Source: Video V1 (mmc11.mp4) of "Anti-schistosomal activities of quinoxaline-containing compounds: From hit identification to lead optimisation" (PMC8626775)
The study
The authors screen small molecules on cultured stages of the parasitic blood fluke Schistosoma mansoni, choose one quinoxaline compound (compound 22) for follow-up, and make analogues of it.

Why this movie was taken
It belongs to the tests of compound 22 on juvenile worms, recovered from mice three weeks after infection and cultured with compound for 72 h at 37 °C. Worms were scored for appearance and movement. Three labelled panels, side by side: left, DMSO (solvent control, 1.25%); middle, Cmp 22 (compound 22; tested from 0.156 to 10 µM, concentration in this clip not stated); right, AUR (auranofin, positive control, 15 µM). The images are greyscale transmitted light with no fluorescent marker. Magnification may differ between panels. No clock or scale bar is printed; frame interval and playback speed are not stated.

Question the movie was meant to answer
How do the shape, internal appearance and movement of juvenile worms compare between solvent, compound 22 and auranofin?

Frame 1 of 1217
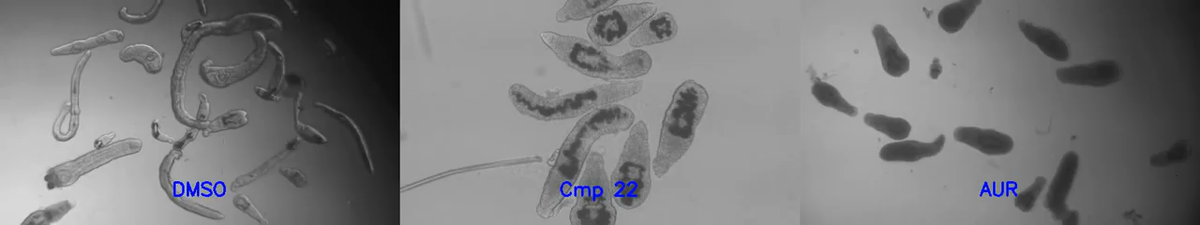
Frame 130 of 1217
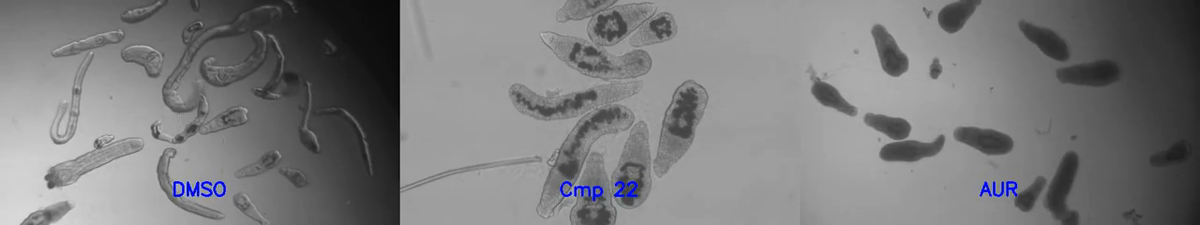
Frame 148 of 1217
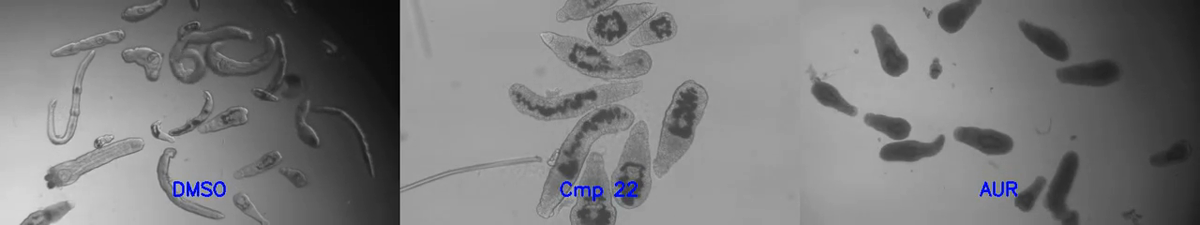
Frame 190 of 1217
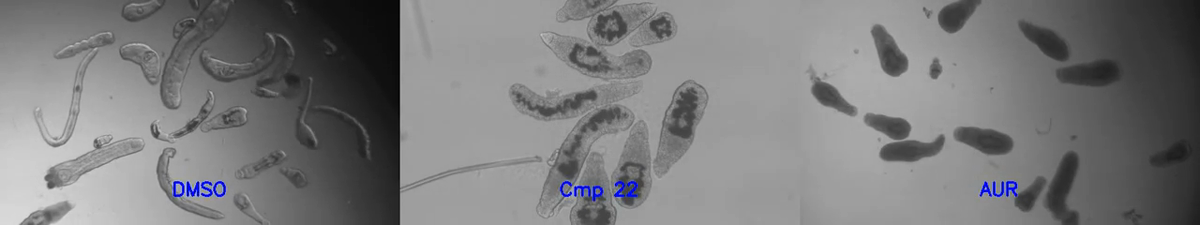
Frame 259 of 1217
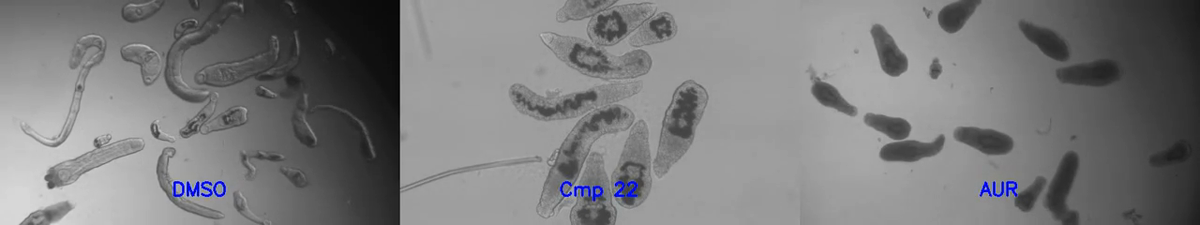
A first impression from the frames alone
Gut contents keep moving slowly while the body wall is nearly still. Frames show one worm's pigment ring breaking and rejoining (1-259), and the arched worm's rear gut mass pinching into lobes, merging, then beading along the strand (847-1216), with outlines almost fixed. Pigment in a small control worm splits and merges several times within frames 1-139, so movement under compound 22 looks slower. Inference: body-wall muscle or its nerve drive is hit harder than gut-wall muscle, or the body wall is mechanically locked while muscle still works. This separates paralysis from death, which a simple motility score would miss.

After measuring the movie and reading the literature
Two drugged juvenile flukes keep squeezing their guts
In 2 of 7 young blood flukes measured under compound 22, slow squeezing travels along the dark gut while the body outline hardly moves, which suggests that these two are immobilised but still alive.

What would decide the mechanism is missing: this clip has no viability dye, stated dose, washout, muscle stimulant or still control worm. What can be judged is whether the gut contents move while the body hardly does. They do, in 2 of 7 compound 22 worms measured.

Juvenile schistosomes carry a dark, blood-filled gut that forks near the front, so pigment shows gut motion. In the tapered worm the front loop thins and parts, and the disturbance runs backward down both gut limbs between about frames 80 and 280. The gut then rests, and a similar event begins near frame 990 (best match r=0.62, lag ~927). Two events are too few to call a rhythm. In the arched worm, constrictions travel rearward at about 0.2 px/frame and later headward at 0.1; three of four tracks beat a mirrored path, one weakly, and one failed.

Drift is excluded: a fibre in the panel moves less than 0.1 px. Two neighbours keep their pigment pattern (Dice 0.95 and 0.97) and two auranofin worms are flat inside, though too dark for a strong negative. Three other worms are ambiguous, because gut and outline move together or change is slight.

The body is not wholly still. Outlines creep above the noise floor, and pigment flow correlates with outline flow at 0.75 in the arched worm and 0.54 in the tapered one. Nearly straight outline profiles in the arched worm during events, and a gut/head correlation of only 0.34, make simple squeezing by the body wall less likely, but do not rule it out.

The best reading is that these two worms are alive and nearly immobilised, with gut squeezing going on. That is inference, supported by the paper: at 0.156-0.625 uM juveniles score 1-3 with 0-20% dye uptake, and at 1.25 uM and above all are scored dead with full uptake; V1 is cited for the non-lethal doses. The authors also count absence of gut movement in the lethal phenotype in adults. So the kind of finding is known; only the description of travelling gut events in these juveniles was not found in what was read.

That compound 22 spares gut muscle selectively is untested, and general decline explains the data as well. Whether the gut is slower than in control is not measurable here, and the two other movies cannot show the gut.

Next test: film single juveniles at matched settings over the dose series, scoring gut waves and body motion separately, with dye, a muscle relaxant and a direct muscle stimulant.

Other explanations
Why the body is quieter than the gut in these two worms, as shares of 100%: (1) general decline of all muscle, or a resting body, with gut motion simply the last easily visible activity: 60%. For: outlines still creep, worms vary. Against: nothing measured. (2) Body-wall squeezing pushes the pigment: 15%. For: pigment/outline flow correlation 0.75 in the arched worm, 0.91 right, 0.86 bottom ring. Against: straight cross-section outline during events, gut/head activity correlation only 0.34, symmetrical run down both limbs. (3) Body wall locked in contraction while muscle works: 12%. For: short tapered bodies. Against: slow outline motion; no relaxant tested. (4) Selective loss of body-wall muscle or nerve drive, gut spared: 10%. For: gut events without matching outline change. Against: 2 of 7 worms have almost still guts; no matched control. (5) Drift, focus or compression: 3%. Against: fibre stable, same measures near flat in the still-ring worm and in AUR.

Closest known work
Nearest opened: PMC8626775 (source): same animals, and gut movement used as a sign of life in adults. Left as new: only the description of gut events travelling in 2 nearly immobile juveniles. PMC6221359 (opened, keyword passages): GSK343 reduces motility and peristaltic movement in adult S. mansoni, meaning waves along the body axis, not the gut. PMC6436750 (opened, keyword passages): harmonine lowers adult motility and dilates the gut; no continuing gut contraction described. PMC11361729 (opened, keyword passages): juvenile/adult viability scored on body movement and opacity. PMC7329083, PMC6881072, PMC8191877, PMC8034724, PMC7271449, PMC12403254 (opened by keyword): no gut-peristalsis score found. PMC3894222, PMC2919380 (search hits, not opened): serotonin and FMRFamide-like peptides excite schistosome muscle. From memory, unverified: some schistosome scales include a level 'no motility apart from gut movements', which would be this state.

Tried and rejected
Whole-panel flow in AUR was dominated by featureless background, so interior kymographs were used. Dice with frame 1 mixes body shift with gut change, so it was not used alone. After removing an affine fit of outline flow, pigment residual p90 is arched 0.29, tapered 0.27, bottom ring 0.25, right 0.21, left strand 0.19, round ring 0.16, small ring 0.11 px: a graded gap, not a sharp one. Arched track at 840-930 failed its mirrored control; the 180-400 bright track is weak. DMSO vs Cmp 22 box change rates per 15 frames came out higher in DMSO (medians 3.7 and 4.3 vs 1.8 and 2.2), in line with 'slower', but DMSO bodies move and panel rates are unknown, so this is not evidence about the gut. Searches for gut movement persisting in immobile schistosomes gave nothing direct.

